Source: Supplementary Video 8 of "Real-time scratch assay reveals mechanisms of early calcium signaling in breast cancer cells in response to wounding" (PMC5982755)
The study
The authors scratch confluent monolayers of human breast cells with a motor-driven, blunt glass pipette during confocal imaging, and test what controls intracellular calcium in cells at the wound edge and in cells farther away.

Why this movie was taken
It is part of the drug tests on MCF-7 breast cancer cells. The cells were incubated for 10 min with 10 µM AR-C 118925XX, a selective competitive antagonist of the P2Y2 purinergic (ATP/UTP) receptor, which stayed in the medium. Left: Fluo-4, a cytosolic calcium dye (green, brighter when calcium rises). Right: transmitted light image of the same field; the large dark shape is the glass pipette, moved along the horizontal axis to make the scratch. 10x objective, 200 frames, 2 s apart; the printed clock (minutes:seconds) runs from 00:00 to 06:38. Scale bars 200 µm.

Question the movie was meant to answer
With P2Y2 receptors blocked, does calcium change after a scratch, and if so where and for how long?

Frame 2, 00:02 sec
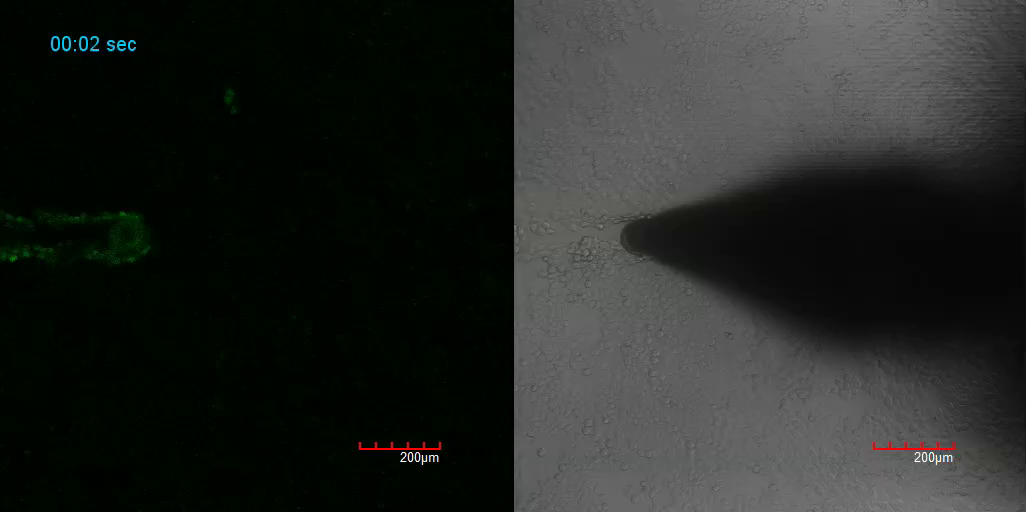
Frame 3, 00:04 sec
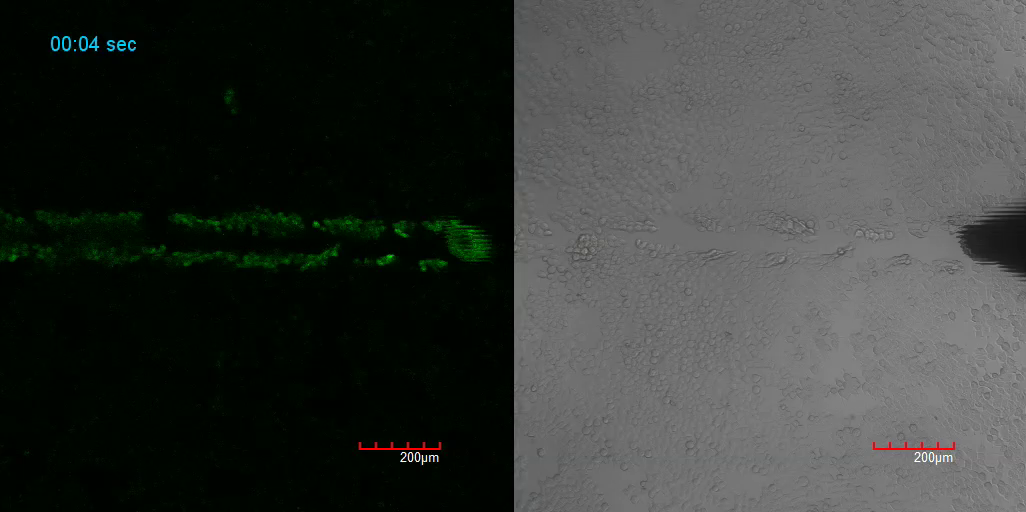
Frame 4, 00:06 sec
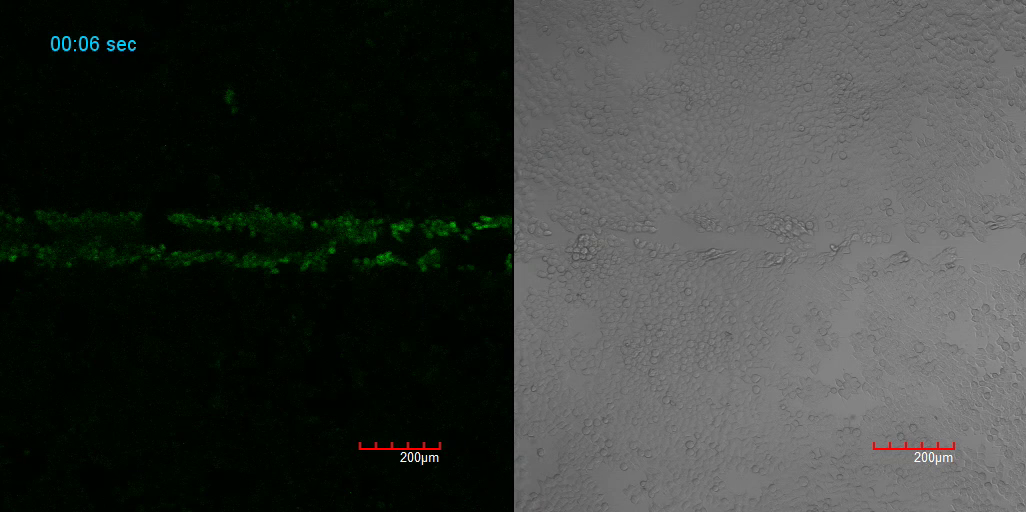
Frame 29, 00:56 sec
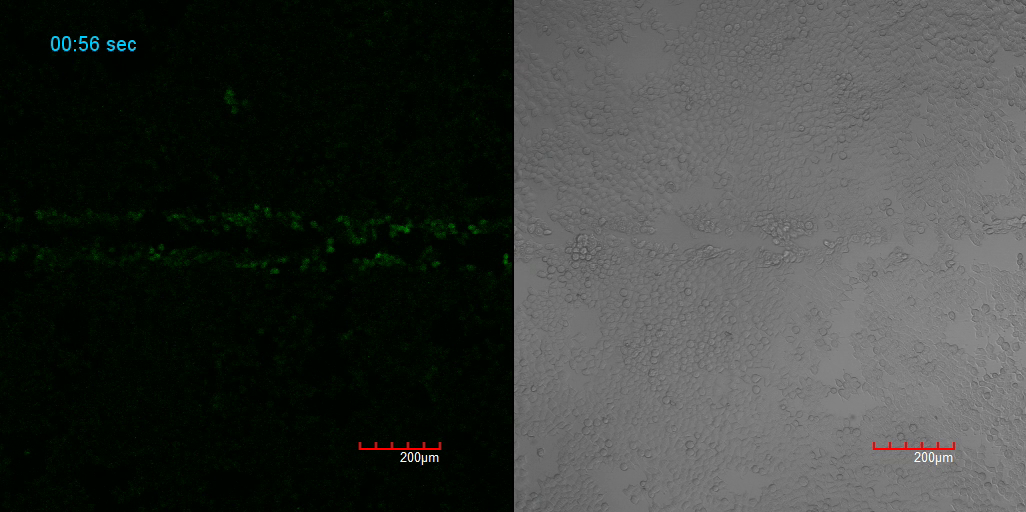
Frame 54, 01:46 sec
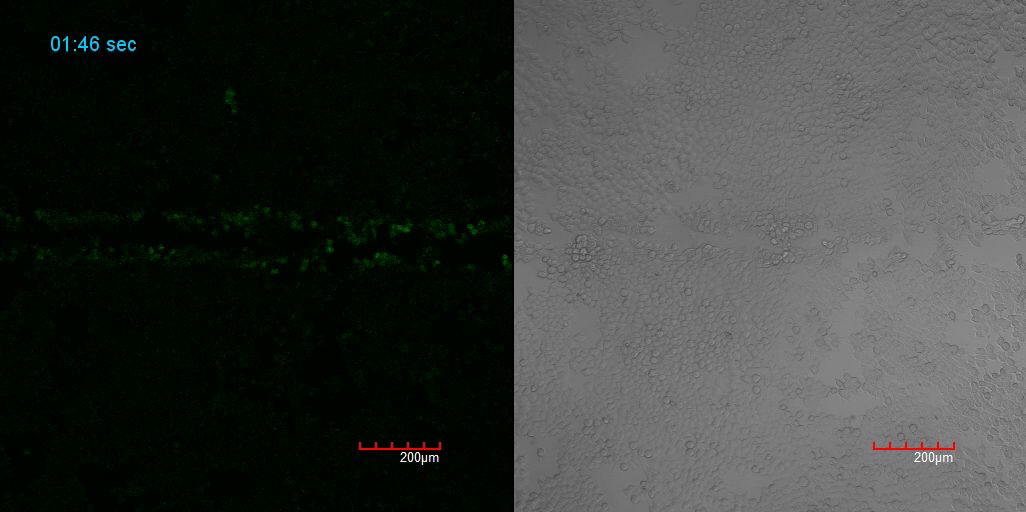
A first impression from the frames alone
The weak outer calcium rise survives probable P2Y2 block, and its timing does not follow simple distance-squared diffusion. The earlier notes put half-rise at about 00:16 some 100 µm out and about 00:36 some 300 µm out. With the scratch at about 00:02-00:06, that is roughly a 2.5-fold delay for a 3-fold distance, or about 10 µm/s between the two points. Pure diffusion from one burst, with an instantaneous cell response, predicts nearer a 9-fold delay. A fixed response latency of around 10 s added to nucleotide diffusion could reconcile the numbers, because a competitive antagonist and slow IP3 build-up would delay weakly stimulated cells. Other options are stirring by the pipette, continued leakage from injured cells, or a weak relay by cells using residual P2Y2 or another receptor. Two distances cannot separate these, but the timing is a sharper test than the mere presence of a rise. The signal is barely above noise in single cells, so it needs pooled traces.

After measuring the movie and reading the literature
Weak calcium spread survives probable receptor block
After breast cancer cells were scratched with their main ATP receptor probably blocked, a weak calcium rise still spread up to about 300 µm into the unhurt cells; it came too late near the wound for simple diffusion alone, but this movie cannot tell delayed diffusion from a steady-speed wave.

First, what the evidence cannot do. I had hoped the timing would identify diffusion. When I planted artificial waves in the real noise of the apyrase movie, a true steady wave of 9 µm/s was misread as delayed diffusion in 36 of 60 runs. Dropping the weak outermost distances makes the two models tie, and the lower side of the wound alone favours steady speed. So that claim is withdrawn.

What is seen is firm but small. With P2Y2 probably blocked, cells away from the scratch still brighten weakly and fade. Between 100 and 300 µm, 58 of 474 cells pass one grey level; with apyrase, which destroys ATP, 0 of 452 do. The mean response falls steadily with distance and is lost near 300 µm. Individual transients are visible and drift is negligible. Compression adds a slow brightening everywhere, so the first reader's outer limit of 400 µm is not supported.

Half-rise moves from 7.5 s at 40 µm to 30 s at 262 µm. Pure distance-squared timing from one burst is rejected: artificial waves of that kind gave a fitted delay between -4 and 3 s, against about 7 s observed. The first reader was right on that point. A fixed delay plus diffusion, or a steady 9-10 µm/s, both remain.

Diffusion is still the better bet for reasons outside this timing. Response size decays with distance, apyrase abolishes the spread in its own movie, and the unblocked fronts lean to distance-squared growth. Near the wound, unblocked cells respond within 2-4 s, against 7-14 s here, as weak receptor drive would predict. But at 238-262 µm the control is no faster, so a constant added delay is not shown. The comparison also mixes scratch speeds, 28-48 against about 430 µm/s. Cause, carrier and receptor under the antagonist are untested.

The paper plots the residual without discussing it: neighbours 0.1 in Fig. 7C, and 0.3 at 150 µm in Supplementary Fig. 4. Its group values overlap with apyrase, and antagonist-treated MCF10A and MDA-MB-231 show almost none, so the result should not be widened beyond this MCF-7 movie. The nearest paper opened, PMC5640625, reports passive ATP diffusion at about 9 µm/s in astrocytes. What is left as new is one arrival-time curve for a weak residual: a new case of a known kind, of modest interest.

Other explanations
1. Weak relay or other process at about 9-10 µm/s (about 20%). For: fits equally to 275 µm and better on the lower side; a true 9 µm/s wave would look the same to my pipeline. Against: amplitude fades steadily with distance; delays lengthen at 286-312 µm, but those bins are weak. Not excluded.
2. Another nucleotide receptor instead of residual P2Y2 (about 25%, overlapping the main account). Same timing and apyrase sensitivity expected. Untested.
3. Pipette stirring (5-10% as main cause, possible contributor). For: tip about 430 µm/s here, 28-53 µm/s in the movies compared. Against: the tip is gone by 6 s while arrivals continue to 30-50 s.
4. Continued leakage from injured cells: can mimic latency; not separable.
5. Scattered margin light or codec (under 5% for 50-250 µm; likely beyond about 350 µm). Against: individual cell transients, later peaks than the margin, absence with apyrase despite a bright margin.
6. Wrong file identity: order matches the supplement list; probable, not certain.

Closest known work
Nearest opened: PMC5640625 (passages): distal astrocyte waves attributed to passive ATP diffusion, about 9 µm/s, no regeneration. Same mechanism and apparent speed; different cells. Left as new: only the arrival-time curve of the weak residual in antagonist-treated MCF-7.
PMC5982755 (source; passages, figures, supplement): residual plotted as size, not timing, and called a block.
PMC4686426 (opened, passages): MCF-10A wounds, distance-graded, apyrase-sensitive Fluo-4 response; no antagonist timing in the passages read.
PMC12071985 (opened, section 2.3 onward): same lab, 10 µM AR-C against added ATP, suppression described as complete; no spatial timing. This counts somewhat against residual P2Y2, though in other cell lines.
PMC2857883, PMC5553643 (abstracts only): ATP waves with bystander release; waves through P2Y12/13.

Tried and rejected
My earlier claim that latency+d² beats constant speed: withdrawn after injection (36 of 60 true constant-speed runs misread) and bin-dropping. My claim that latency appears only with antagonist: narrowed. The 129-141 of 150 bootstrap wins measure sampling noise, not ability to identify the law. Raw half-rise from frame 1: codec settling dominates. Bare patches as background: their dip is as large as part of the signal. Apyrase trace as codec template: half-times unusable beyond 250 µm, and with it latency+d² and constant-speed-with-offset tie (AIC 6.5 and 5.9). Responders only: constant speed 4.0 against 4.8. Quadrant fits do not separate the laws. d² from lane centre does better than from the margin (AIC 22) but still loses. Thapsigargin as quantitative null: later brightening spoils its baseline. First timing run failed. Sixth movie s007 refused.

